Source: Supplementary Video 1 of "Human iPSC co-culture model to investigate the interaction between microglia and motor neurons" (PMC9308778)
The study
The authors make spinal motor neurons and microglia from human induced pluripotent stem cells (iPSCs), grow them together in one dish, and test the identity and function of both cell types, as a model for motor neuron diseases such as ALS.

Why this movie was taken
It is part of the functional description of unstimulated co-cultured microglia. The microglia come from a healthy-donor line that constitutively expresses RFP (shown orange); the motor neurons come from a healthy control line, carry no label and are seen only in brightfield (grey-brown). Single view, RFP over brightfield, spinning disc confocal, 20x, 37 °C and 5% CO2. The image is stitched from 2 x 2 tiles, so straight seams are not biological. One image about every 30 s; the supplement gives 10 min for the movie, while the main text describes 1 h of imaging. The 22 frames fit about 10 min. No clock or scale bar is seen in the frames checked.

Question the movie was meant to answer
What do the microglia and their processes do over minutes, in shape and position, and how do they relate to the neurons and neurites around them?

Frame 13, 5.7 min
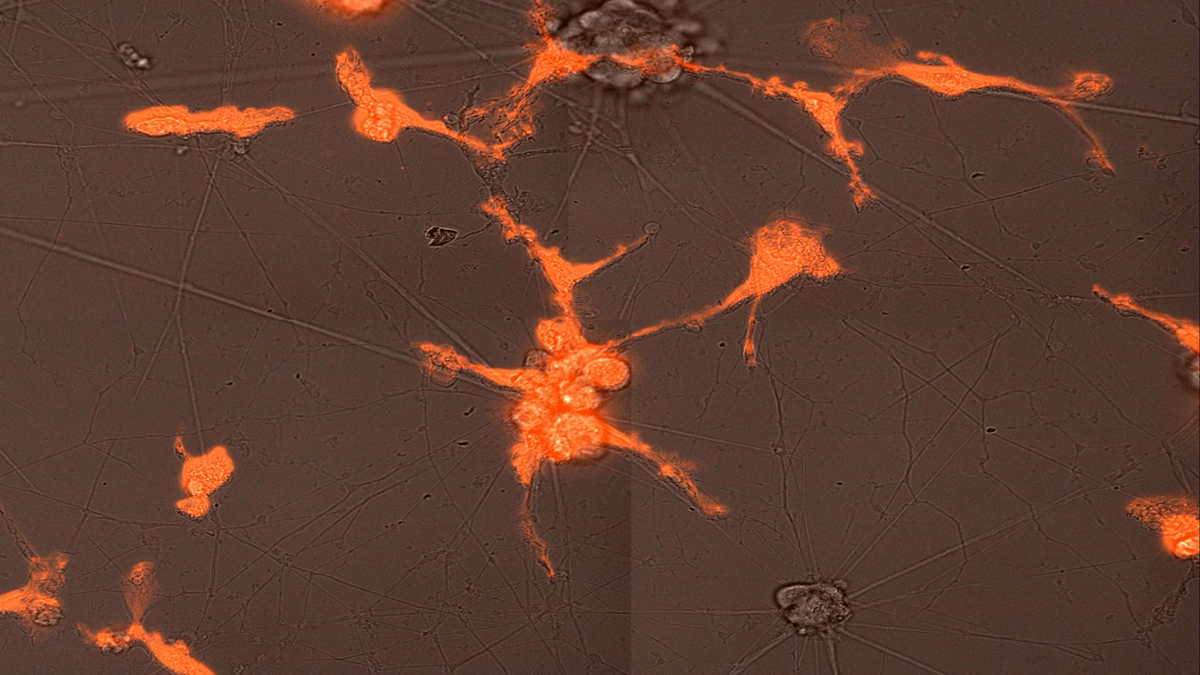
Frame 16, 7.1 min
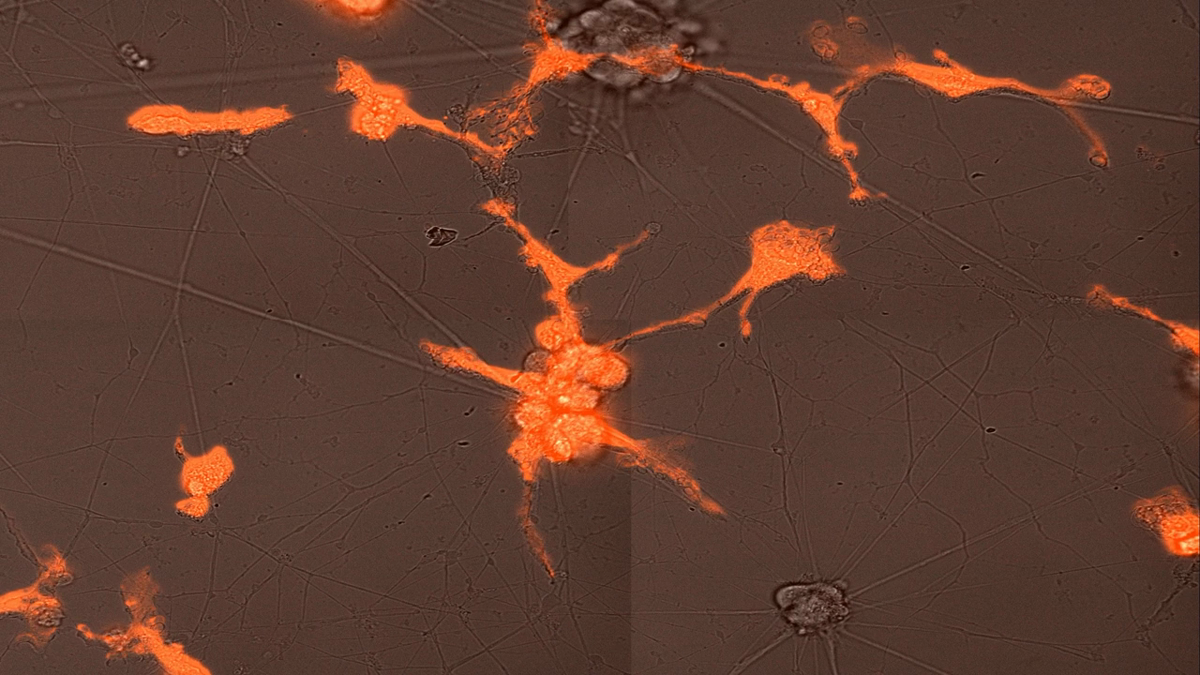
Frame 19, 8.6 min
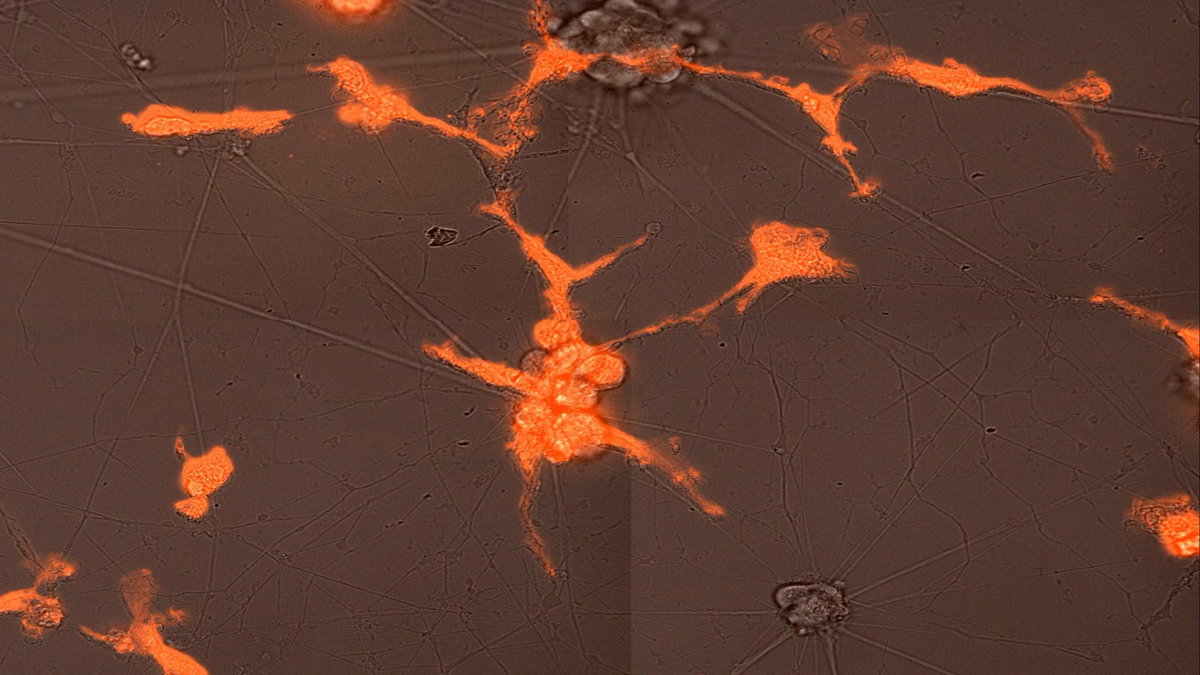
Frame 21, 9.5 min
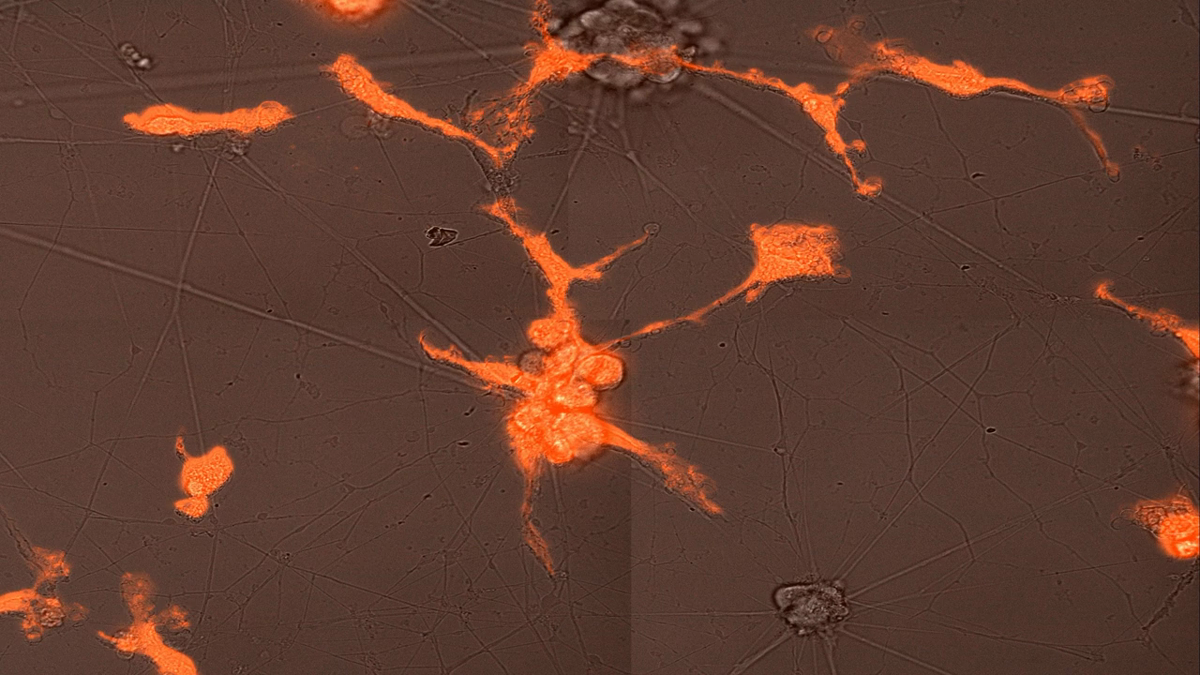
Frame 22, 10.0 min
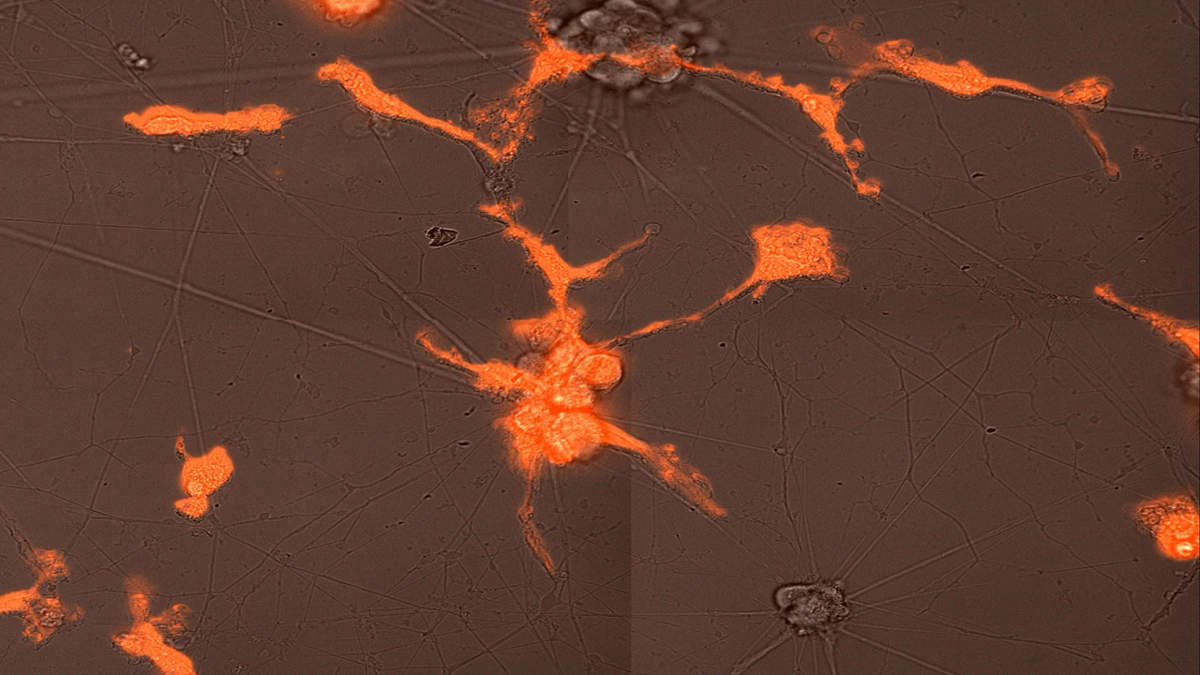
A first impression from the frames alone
An RFP-positive cell body swells, leaks and empties in an unstimulated healthy co-culture. Seen: the rounded body enlarges, its refractile granules lose contrast, an RFP haze spreads around it, and by 9.5 min only a pale round outline and a granular clump remain, while its elongated partner stays RFP-bright. Known: lytic deaths such as pyroptosis or secondary necrosis swell and release soluble protein while organelles stay in the corpse. Inference: this is probably membrane rupture. The background describes only baseline surveillance, so a death in an unstimulated dish is unexplained and could mean overloading with phagocytosed material, inflammasome activation or light damage.

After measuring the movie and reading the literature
A human microglial cell bursts during routine filming
In the one film of an unstimulated dish of human microglia and motor neurons, one grain-filled microglial cell lost its membrane seal within about two minutes, spilling its red protein in a spreading cloud and leaving a balloon and granules while the cell touching it stayed bright; why it burst is unknown.

No death dye, z-stack, inhibitor or light-dose control exists for this movie, so the cause of what follows is untested.

In the one unstimulated movie, one RFP-bright cell packed with refractile granules lies across an elongated microglia. Between 7.6 and 8.6 min its granules lose contrast and an RFP-filled balloon pushes out; by 9.5-10 min the balloon is an empty pale ring beside granular clumps. The neighbour stays bright and changes shape.

The decisive evidence is the RFP cloud. Off-cell red close to the body rises from 0.0 at frame 16 to 8.8 at frame 19 and drops to about 2, while at 300-330 px it rises later, from 0.7 to about 2.7. Drift is at most 1 px and sharpness is constant. Some measurements are less tidy: a small field-wide colour step precedes the event at frame 14, texture fades slowly from frame 8, red is clipped inside cells, and one small loss patch elsewhere was not examined. None of these would produce a local gradient that starts at the body and flattens. The observation is confirmed and membrane rupture is well supported.

That this is a separate cell is inferred: shared cytoplasm would have drained the neighbour. Overload, inflammasome activation and light damage remain guesses. The body was already round at time zero, so secondary necrosis of a dying cell fits at least as well as primary lysis. Light could have tipped it over; the only 60-min survivor shown is one selected cell in Fig 5A.

In Movie S2, two RFP cells abruptly lose most fluorescence within one 5-min interval and leave granular husks; a third is ambiguous, and one large control cell fades slowly. These cells had received zymosan, so they are not unstimulated repeats. Neither clear case shows obvious pHrodo signal beforehand, which does not favour overload.

The passages read do not mention the event. The paper uses the start of this field as its unstimulated example in Fig 6A and reports low cleaved caspase-3 in microglia, a marker that can miss non-apoptotic lysis. IL-1beta in the medium is low.

The sequence is known. Pyroptotic macrophages balloon, lose fluorescent protein and keep organelles, and zebrafish microglia round up and burst in a partly necroptosis-dependent way, with vacuole load not predicting which die. What is left as new is one well-resolved case in human iPSC microglia, a caution about treating such dishes as free of lysis. Dye uptake, pathway blockers and a light series over the full hour would decide route and frequency.

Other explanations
1. Lifted, detached or out of focus (about 2%): against, ring and granules stay in place, background focus is constant, cloud spreads.
2. Bleaching, display scaling (<1%): a field-wide colour step exists at frame 14, but it cannot make a local gradient peaking at frame 19.
Remaining rivals concern route or trigger; all untested, likelihoods are judgement:
3. Secondary necrosis of an already dying or dead cell (about 40%): for, round and granular from frame 1, sitting on another microglia, debris nearby by frame 8; against, no apoptotic fragmentation seen in 7 min.
4. Primary lysis of a loaded phagocyte, necroptosis- or pyroptosis-like (about 30%): for, granule load and low cleaved caspase-3 in these cultures (population data); against, granule content unknown, cells A and C in S2 show no obvious pHrodo signal before loss, vacuole load did not predict death in the fish study, and IL-1beta in co-culture M0 medium is only 44 a.u. (insensitive to one cell).
5. Light or handling damage (about 25%): for, repeated exposure and an event late in the clip; against, one other cell in this field is intact at 60 min in Fig 5A, but that is a single selected cell.

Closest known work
Nearest: PMC11524473 (opened by keyword). Zebrafish embryonic microglia stop, retract, round up and burst without apoptotic bodies; debris falls with Nec-1 and NSA (and also with Z-VAD); other microglia eat it. Same: a rounded microglia bursts without added stimulus. Differs: fish in vivo, 5-min frames, mechanism tested. Left as new: one event in human iPSC microglia at about 30-s frames with a visible cloud of released protein.
PMC5682879 (opened): pyroptotic mouse macrophages swell with round extrusions and lose tdTomato/GFP starting 4-5 min after dye entry; toxin-triggered.
PMC6294780 (opened): balloon-like protrusions as membrane integrity fails in pyroptotic macrophages.
PMC10611922 (opened): soluble proteins leave pyroptotic corpses while organelles stay.
PMC5470330 (opened by keyword): earlier RFP iPSC-microglia co-culture imaging; no lysis in passages read.
PMC10517114 (opened by keyword): ALS follow-up; no microglial lysis in passages read.
PMC5263237 (abstract only): microglial turnover by proliferation and apoptosis.

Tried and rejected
Drift, focus change and repeated frames. Detachment. A tile-wide background change as sole cause: the rise begins as a gradient centred on the body, but later spread looks weaker in the right-hand tiles and a small field-wide step precedes it, so no diffusion rate was fitted. An unlabelled granular cell in Movie S2 spreads rather than bursts. The 131-px loss patch at frame 6 was not followed up. A rate per hour was not estimated from one event.

